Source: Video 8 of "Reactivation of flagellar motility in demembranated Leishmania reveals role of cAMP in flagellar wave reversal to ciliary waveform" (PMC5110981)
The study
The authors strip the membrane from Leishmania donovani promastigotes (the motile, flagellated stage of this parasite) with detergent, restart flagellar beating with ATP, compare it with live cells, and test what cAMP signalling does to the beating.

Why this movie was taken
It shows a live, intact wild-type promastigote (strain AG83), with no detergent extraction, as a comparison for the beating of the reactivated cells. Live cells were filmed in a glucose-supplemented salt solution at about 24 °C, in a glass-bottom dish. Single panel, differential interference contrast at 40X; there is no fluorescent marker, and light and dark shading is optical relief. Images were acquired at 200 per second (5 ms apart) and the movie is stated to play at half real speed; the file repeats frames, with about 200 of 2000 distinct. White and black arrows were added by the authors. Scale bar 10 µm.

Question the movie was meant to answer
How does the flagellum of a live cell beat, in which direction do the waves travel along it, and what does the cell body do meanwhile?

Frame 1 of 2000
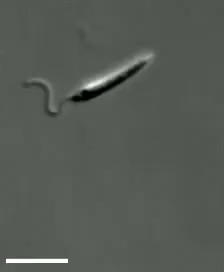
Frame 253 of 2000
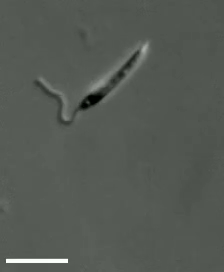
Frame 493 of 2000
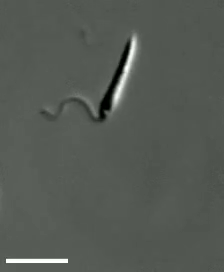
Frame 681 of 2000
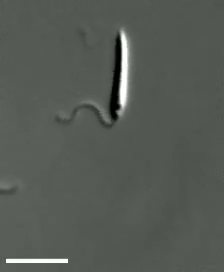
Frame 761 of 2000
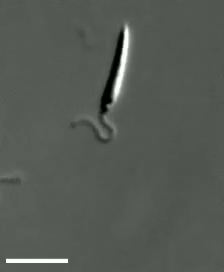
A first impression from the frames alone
Both wave directions turn the body in the same sense because the loop moves the flagellum to the other side of the body; only the changeover stroke turns it back. Seen, with rough angles from the sheets: the body turns one way by about 45-55° during base-to-tip beating (to frame 681). It swings back some 25-35° as the loop opens into a hook (about 968-1025), then turns again in the original sense by roughly 50° during tip-to-base beating. The flagellum lies on one side of the body up to the loop. Its distal shaft crosses the body axis at frames 854-911 and lies on the opposite side afterwards. Inference: the first beat pushes the anterior end away from the flagellum and the second pulls it toward the flagellum, so swapping sides preserves the sense of turning. The loop could therefore be a functional transfer stroke in a tumble-like manoeuvre, although the notes treat it mainly as a stall.

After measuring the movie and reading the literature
A reversing flagellar bend swings the parasite back
In the one beat change filmed, a bend travelled part-way along the flagellum of a Leishmania cell, stopped and ran back to the base, while the flagellum moved to the other side of the body and the body swung back about 28 degrees before turning on in its original direction.

A live promastigote first rotates with base-to-tip beats, then returns to tip-to-base beating. The first reader proposed that both beat types turn the body the same way because a loop moves the flagellum across the body, and that only this changeover turns the body back. Everything here rests on one switch in one cell, so conservation of turn sense cannot be compared with chance.

'Only the changeover turns it back' is wrong: all five base-to-tip beats before the loop swing back 7-15°. The changeover swing, about 28°, is about twice the largest of these.

The broad motion is real. Heading from a midline fit advances 63° by frame 701, falls about 28° between 893 and 1013, and regains about 52° by 1561. The flagellum lies on one side until the loop and on the other afterwards; its tip crosses the body axis at 893 and its mean position at 973.

Tracing through the loop shows what the changeover is. One bend leaves the base at about 753, reaches 0.59 of the flagellum at 893, pauses, then runs back to the base by about 1020 with unchanged sign. As it retreats, the flagellum beyond it is flung across the body. A planar drag calculation with standard coefficients, fed only the shapes, gives +60° for the base-to-tip phase (observed +63°), -30° for the back-swing (-25.5° in the same window) and +21° for the recoil (+24°), with r=0.93 overall. Back-swing and recoil are well explained as passive counter-rotation, and they nearly cancel. That the caught bend's sign sets the final side is inference; the trigger for reversal is untested.

The second half of the interpretation is weaker. Nearly half of the later turn is recoil. In the following tip-to-base beats the model yields only 7° of 22°, and removing the flagellum's sideways offset barely changes that; after 1401 step-by-step agreement is lost (r=0.10), where tracing is also poor. The live cell of Video 5 turns about 35° during tip-to-base beating, toward its flagellum's side, with no switch. Curved swimming or roll are adequate rivals, though defocus is visible only later.

The paper reports the reorientation, the takeover and the spear stage; Figs 2, 4 and 7 and the supplement text show no back-swing, side swap or reversing bend. The nearest paper opened is Wang 2020, PMC7595685: fixed polarity, and a stalling, reversing bend in the opposite switch. What remains is a measured return switch and its counter-rotation, a new case of a known kind.

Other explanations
1. First reader's reading: both wave directions turn the body the same way because sides are swapped. The base-to-tip half is supported (model +60 of +63°). The tip-to-base half is poorly supported: +6.6 of +21.8° at 1101-1401, and removing the flagellum's mean sideways offset changes the prediction only from 5.9° to 4.8°. For it: lateral offset and turning decline together, and Video 5 turns toward its flagellum's side. About 30%.
2. Later turning is ordinary curved tip-to-base swimming or realignment, perhaps with out-of-plane beating or roll. For: Video 5 turns about 35° with no switch in the clip; the flagellum is foreshortened after about 1480 and later defocused. Against: the flagellum looks in focus during 1101-1401, where the model already falls short, so out-of-plane motion there is not shown. About 55% for the unexplained part.
3. Functional 'transfer stroke' in a tumble: function untested, 1 event, and back-swing plus recoil leave almost no net turn. About 10%.
4. Artefact (splice, drift, flagellum contaminating the heading): an early mask was contaminated and was replaced. Under 3% for the main motions; heading bias could contribute to the late shortfall.

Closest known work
Nearest opened: PMC7595685 (passages), Wang 2020, L. mexicana. Same: asymmetric base-to-tip beat of fixed polarisation, so fixed turn sense; in the switch from tip-to-base to base-to-tip, a wave stalls and reverses. What is left: the opposite switch order, with the reversal timed against body heading and a drag calculation of the counter-rotation; not found in the passages read.
PMC6737910 (passages): the Leishmania bend plane changes within a beat and cells tend to swim curved paths; a possible reason for the planar model's shortfall.
PMC12637542 (passages): rotation of 45 ± 25°/s after a switch into base-to-tip beating; no return switch in what I read.
PMC6333917 (passages): hydrodynamic model of tip-to-base swimming near walls.
PMC5110981: source paper.
Gadelha 2007, Holwill & McGregor 1975 and Sugrue 1988 (cited for beat switching or wave reversal) were not opened; prior description there cannot be excluded.

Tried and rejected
Heading from whole-cell masks was contaminated by the flagellum; replaced by a midline fit. Automated heading in Video 7 was unreliable; only visual reading is used. Tracking the most negative curvature followed the wrong bend; redone with positive curvature. Some traces fit poorly at the base (frame 161) and the foreshortened traces after about 1480 have a false basal kink, so 1401-1561 model values are unreliable. The 37.9 Hz tip-to-base peak comes from a short window and is not relied on. Mirroring or time-reversing shapes flips the predicted turn, but symmetry guarantees that; it is not evidence.

